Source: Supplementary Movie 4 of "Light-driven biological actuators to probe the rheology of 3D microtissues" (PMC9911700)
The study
The authors grow small 3D tissues of NIH 3T3 mouse fibroblasts in collagen I, each anchored between two flexible T-shaped PDMS cantilevers. The cells stably carry a CRY2/CIBN optogenetic probe: blue light recruits the RhoA activator ARHGEF11 to the cell membrane. RhoA is a major regulator of cell contractility. The authors use local illumination to study tissue mechanics.

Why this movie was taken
To follow one representative microtissue when only its left half is illuminated with blue light (marked by a blue rectangle) at 2 min 30 s; the standard pulse is 500 ms at 1.8 mW/mm². Top: brightfield, seen from above, with a cantilever at each end. Middle: the same view with arrows for local displacement from particle image velocimetry relative to the first image, coloured 0 to 5 µm. Bottom: map of strain along the long (x) axis, εxx, from -6 to +2%; negative means shortening, positive means stretching, and orange is about zero. Clock in min:s, 00:00 to 20:00; images about every 30 s. Scale bar 50 µm.

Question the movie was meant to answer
How do displacement and strain vary across the tissue and over time, in the illuminated and non-illuminated halves?

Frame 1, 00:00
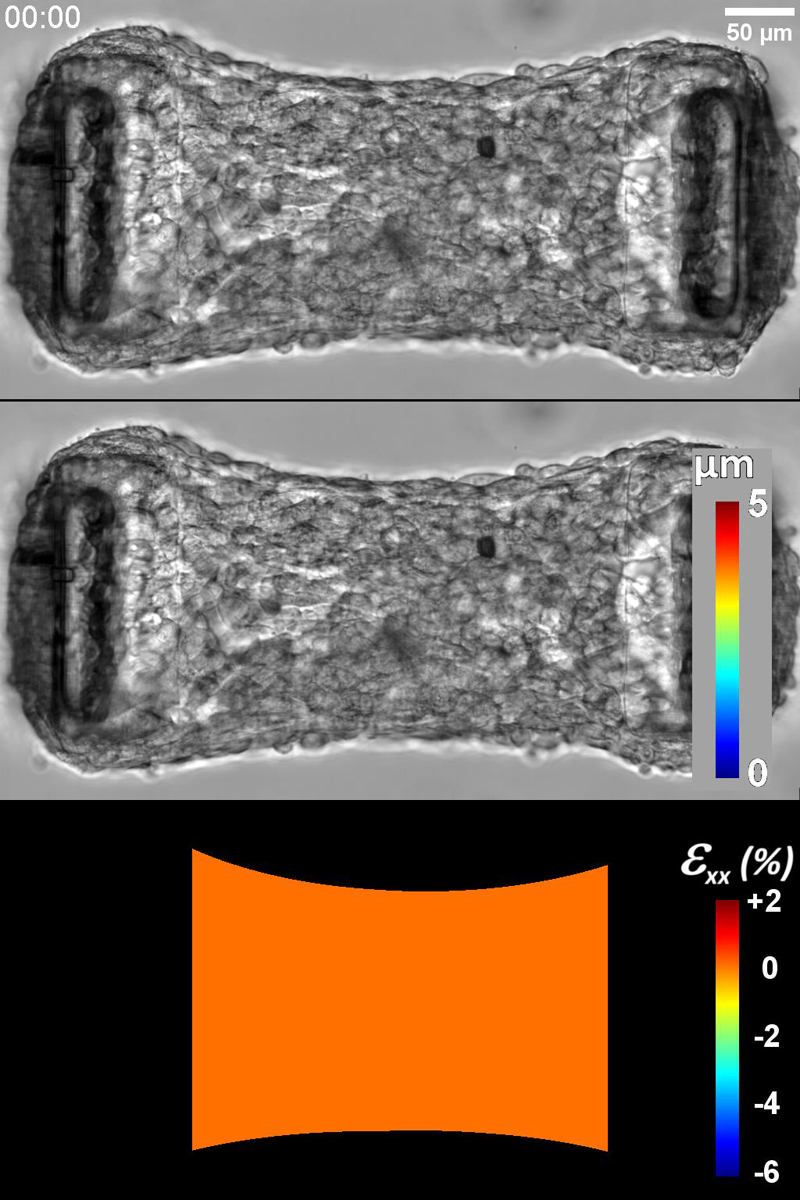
The NIH 3T3 fibroblasts have built a small, load-bearing tissue: by pulling on collagen I they have compacted it into a continuous band slung between two flexible cantilevers, whose caps sit embedded in each end. The two free edges curve inward, as expected when contractile cells pull the sides in while the anchors hold the ends apart. Elongated cells lie along these edges, and probably also carry tension between the anchors, whereas the interior is densely packed with cells of less obvious orientation.

In fibroblasts generally, active RhoA drives ROCK and formin signalling, which raises myosin II activity and actin assembly; adhesions pass that force to collagen and neighbouring cells. Here blue light should make CRY2 bind membrane-anchored CIBN, bringing ARHGEF11 to RhoA. Stimulating only the left half asks whether those cells shorten, whether the unstimulated half stretches in response or contracts too, and how fast both recover.

The tissue is now unstimulated, 2 min 30 s before the pulse, and presumably holds a resting tension balanced by the bent cantilevers. The absent displacement arrows and uniform zero strain do not mean the cells are force-free: this image is the reference, so all later values are changes from this pre-tensed state.

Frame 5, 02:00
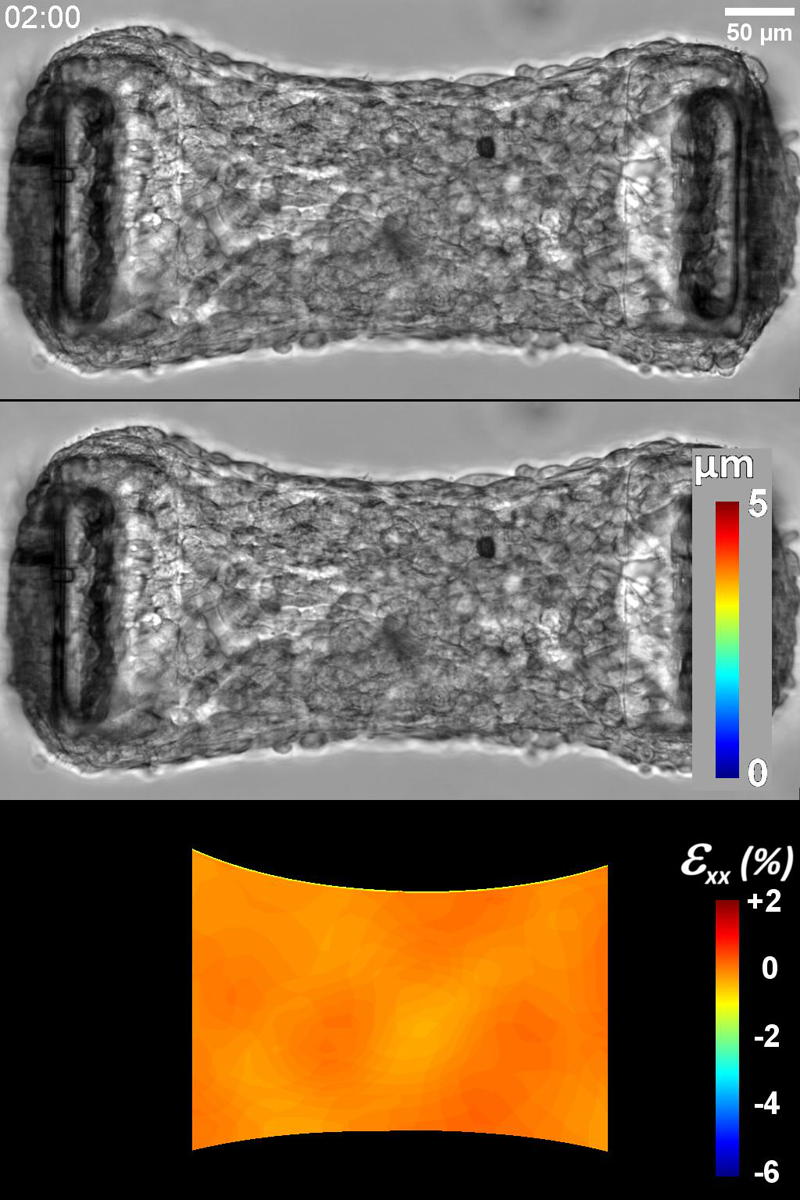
The unstimulated tissue holds a steady mechanical balance: over two minutes both cantilever caps stay in place, the free edges keep their curvature, and no displacement arrows appear. Myosin motors and actin filaments are probably turning over throughout, but the fibroblasts' summed pull still matches the resistance of the bent cantilevers and the collagen.

Strain along the long axis stays within roughly half a percent of zero in both halves, in patches that mostly shift between images. A faint shortening near the centre is already there at 00:30 and does not build up, so it does not indicate progressive contraction. It could be a small local adjustment between cells, or a tracking error that persists because every image is compared with the same first one. Neither half is drifting before the pulse, which makes this a sound baseline: a sustained, side-specific strain well above this level could be attributed to RhoA activation.

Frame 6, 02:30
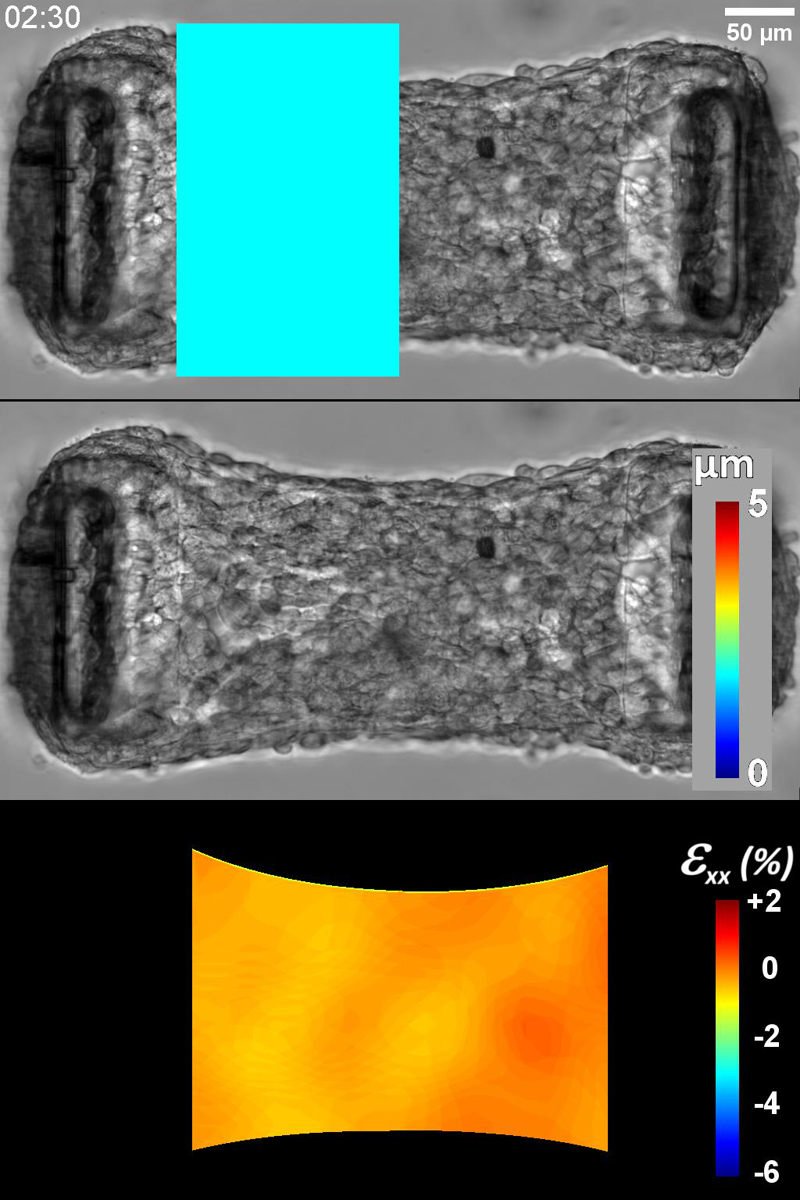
The fibroblasts between the left cap and the tissue's midline now receive the blue pulse, while those in the right half and around both caps are spared. In other cells, CRY2 binding to CIBN brings ARHGEF11 to the membrane in under 10 seconds (PMC5309899), so RhoA is probably already being loaded with GTP here. Force still depends on ROCK raising myosin light-chain phosphorylation and on the motors pulling actin tight.

That pull appears to have just begun, so this image was probably taken slightly after the light reached the cells. The left cap and the tissue at the far anchor have each moved inward by about half a micrometre, in opposite directions; before the pulse their spacing varied by only about 0.2 µm. Whole-tissue drift cannot bring the two ends together. Arrows seem to be drawn only above about 1 µm, so their absence hides this small motion. The illuminated half reads about 0.4% shorter and fairly evenly so, which fits the onset of contraction. The small stretched patch in the right half, about 0.2%, is no larger than the baseline fluctuation.

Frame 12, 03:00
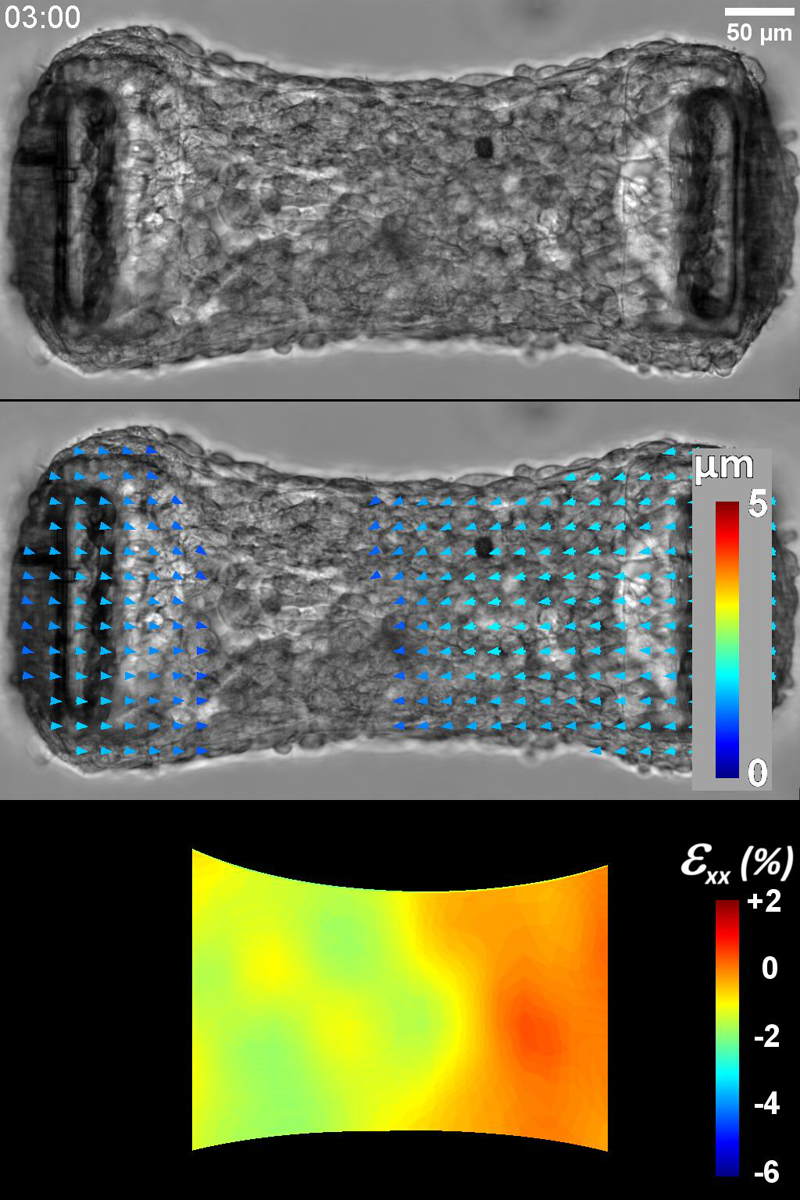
The illuminated fibroblasts are contracting strongly within 30 seconds of the pulse, and both cantilevers are bending under their pull. Their half has shortened along the long axis by roughly 1 to 2%, about three times more than at 02:30. ARHGEF11 recruitment has probably driven RhoA and ROCK to raise myosin activity on existing actin. The patchiness could reflect uneven probe levels, cell alignment or matrix stiffness.

Tissue on either side moves toward a nearly stationary zone within the stimulated half, and each cap has shifted inward by about 1.5 µm. In the unstimulated half, only the outer part near the far anchor is carried along with strain near zero, transmitting tension without obvious contraction; its slightly stretched patch is still too weak to show passive stretching. The part next to the midline shortens too, by more than 1% over the first 25 µm or so and more weakly to about 80 µm. Scattered light, cells spanning the border, smoothing of the strain map or an active response to the neighbours' pull could all produce this.

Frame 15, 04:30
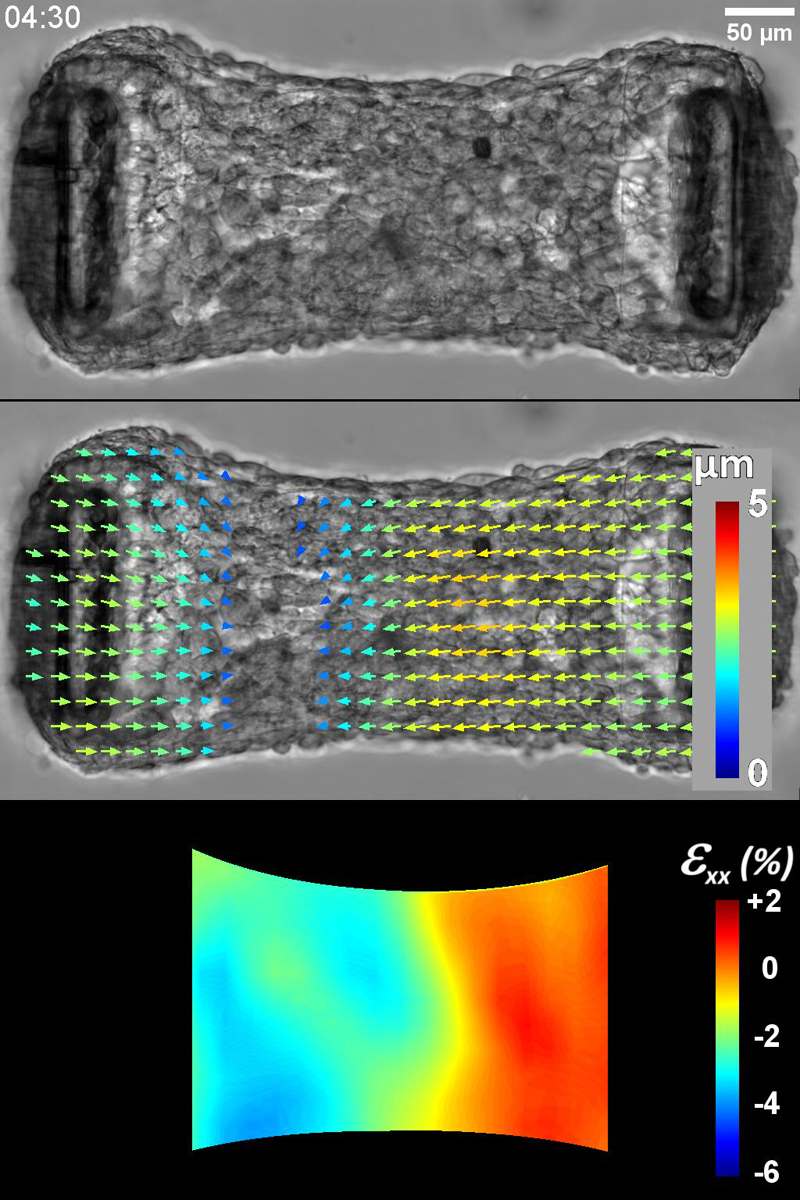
The illuminated fibroblasts keep tightening two minutes after a half-second pulse: shortening in their half has roughly doubled, to about 3 to 4% in places. CRY2–CIBN pairs take about 5 minutes to separate in the dark in other cells (PMC5309899), so ARHGEF11 is probably still driving RhoA and myosin, although the last 30 seconds add less than those before.

The outer part of the unstimulated half now stretches, by up to about 1%. Tissue past the midline has moved over 3 µm toward the stimulated side, but the far cap only about 2.7 µm, so the cells and collagen between are drawn out. This stretch has grown steadily well beyond baseline, so passive stretching is now convincing. Much of the pull still passes through to bend both cantilevers further.

The border between shortening and stretch is not at the light edge but roughly 60 µm beyond it, so a strip of unlit tissue shortens along with its neighbours. The border has moved back toward the midline since 03:00, which argues against contraction spreading progressively from cell to cell. Scattered light, cells crossing the border or an active response within the strip remain possible, as does weak activity farther out that resists the stretch.

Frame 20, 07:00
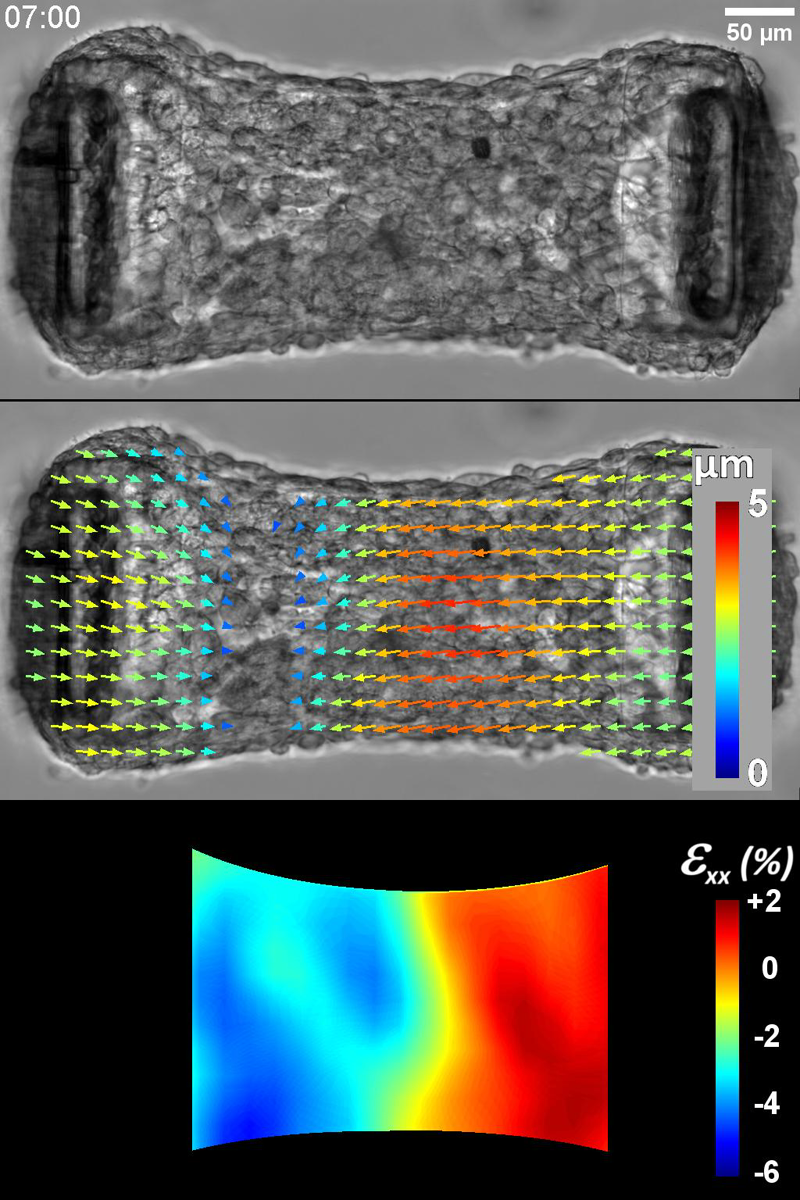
The illuminated fibroblasts are approaching peak shortening four and a half minutes after the pulse, but the tissue's tension has already levelled off. Their half is 4 to 5% short in places and adds little in the last 30 seconds. The caps are about 5.4 µm closer together than at rest, nearly the same as at 04:30, after a flat maximum of about 5.5 µm between 05:30 and 06:30. Because shared drift cannot alter cap spacing, this means that cantilever load has plateaued; RhoA-driven myosin pull is probably balanced by the load, perhaps as CRY2–CIBN pairs begin to separate.

The tissue now changes mainly by trading length between its halves. The outer unstimulated half keeps lengthening, to about 1 to 1.5%, as tissue past the midline is drawn to about 4 µm while the right cap slips back slightly, from about 2.6 to 2.5 µm.

Growing stretch under nearly steady tension suggests viscoelastic creep, with collagen and cell–cell links slowly yielding; falling resting contractility on that side is an alternative. The border between shortening and stretch has moved from about 60 to 50 µm past the midline, back toward the illuminated cells, again arguing against spreading contraction.

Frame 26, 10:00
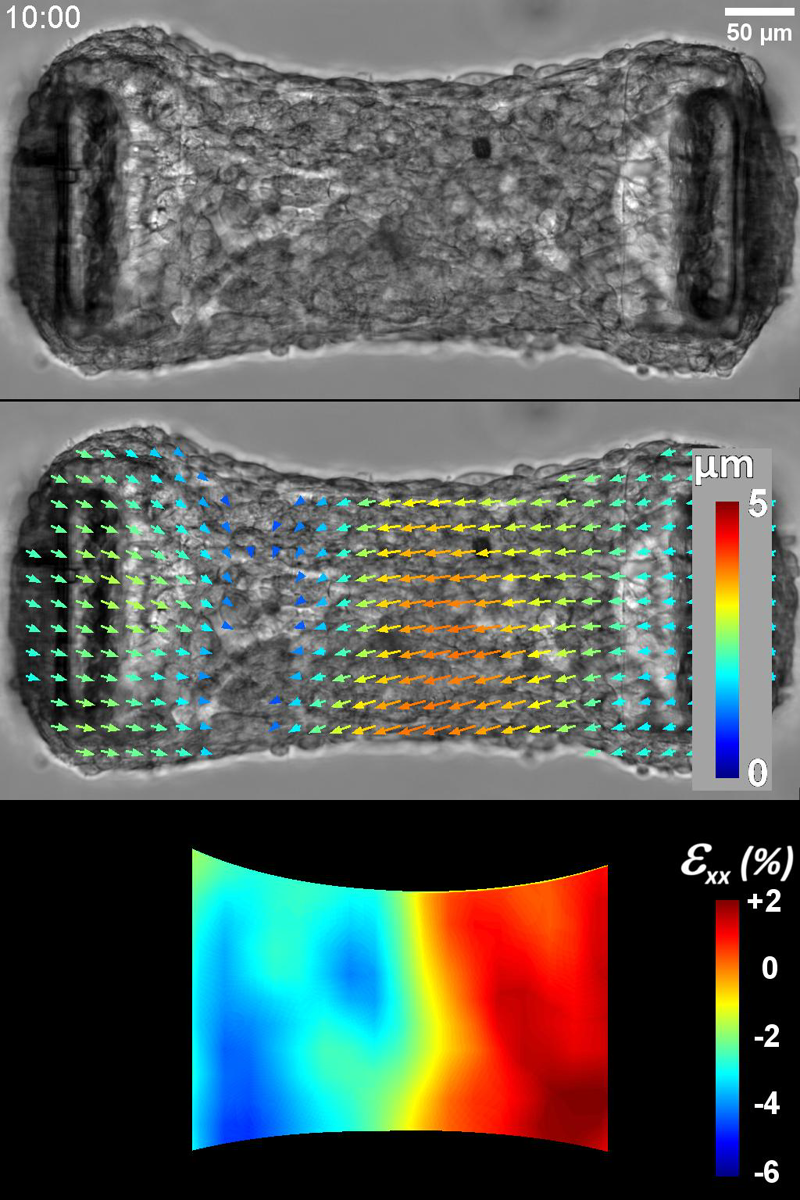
The illuminated fibroblasts have passed their peak and are starting to relax, while the unstimulated half has gone on stretching. Average shortening in the lit half is greatest between about 07:00 and 08:30, near 3.5%, and has eased to about 3.2%. Both cantilevers spring back, to about 2.4 µm on the left and 1.8 µm on the right, so the caps are about 4.2 µm closer than at rest rather than 5.4. Because both retreat outward, tissue tension has really fallen, by roughly a fifth. CRY2–CIBN pairs are probably separating by now, returning ARHGEF11 to the cytosol, so RhoA is switched off and phosphatase lowers myosin activity.

The stimulated half re-lengthens unevenly, by about 0.7% near its lower centre, while patches of about 4% persist. The unstimulated half does the opposite: its outer part lengthens further, from about 1.0 to 1.2% on average and to almost 2% near the lower far corner, levelling off only around 09:30.

A purely elastic passive tissue should shorten as tension falls. Stretch that peaks after tension fits creep, in which collagen and cell links are still yielding toward the length the load demands. A loss of resting contractility there would look similar. Next to the midline, fading shortening of the unlit strip adds to the lengthening, and the border draws in to about 40 µm past the light edge.

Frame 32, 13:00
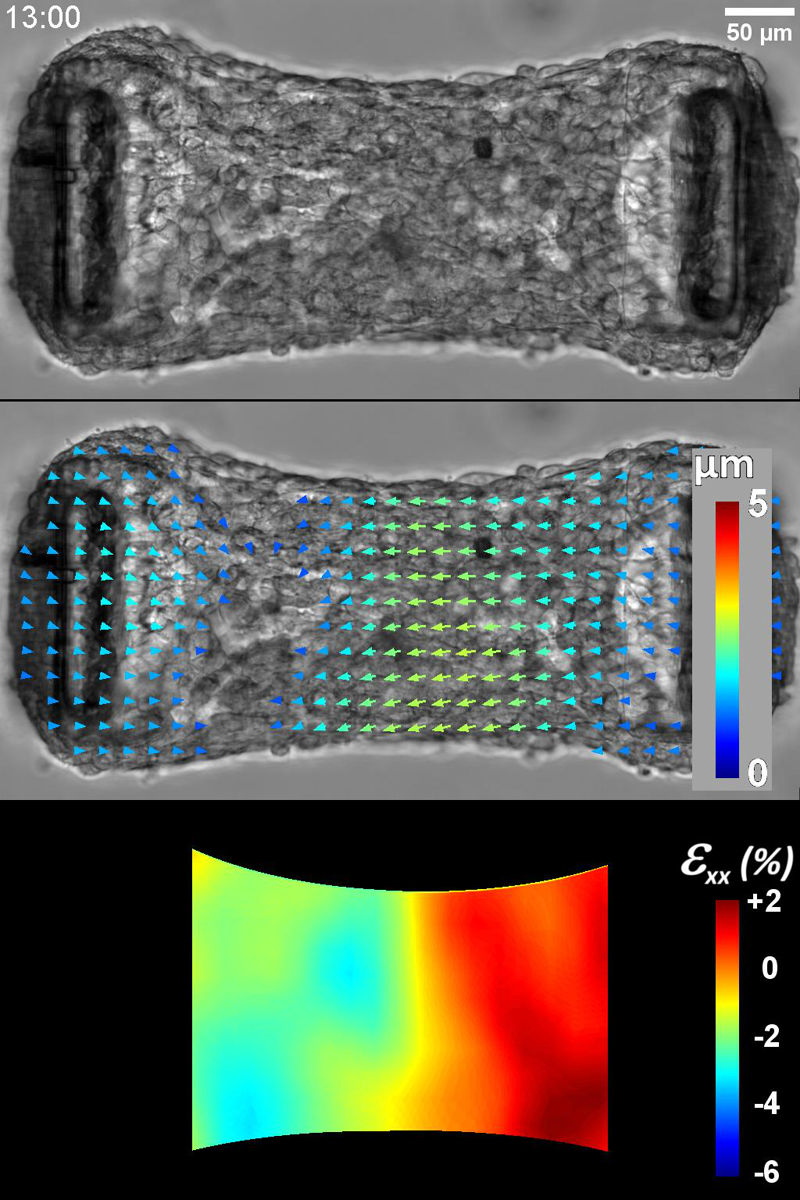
The illuminated fibroblasts keep relaxing, now eight to ten and a half minutes after the pulse. The decline is mostly steady, with one larger step in the last 30 seconds that appears in strain and cap spacing alike and may reflect uneven timing between images. That pace fits gradual CRY2–CIBN separation followed by slower loss of RhoA and myosin activity. Shortening in their half eases to about 2–3% in most places. The patches that were shortest at 10:00 remain the shortest, so the contraction fades largely in place, preserving local differences in probe level, cell alignment or matrix stiffness.

The regained length goes mainly into letting the cantilevers unbend: the left cap is now about 1.4 µm and the right about 0.9 µm inward of their starting positions. Their combined deflection, and so the added tension, has fallen by nearly half since 10:00, yet the outer unstimulated half travels back with its anchor and keeps most of its stretch, losing only about 0.15% of roughly 1.2%, in the last minute or so. Its stretch therefore does not follow the load, as expected if collagen and cell links have yielded viscously and recoil slowly. Reduced resting contractility could still contribute; whether the stretch later disappears will show if the yielding is reversible.

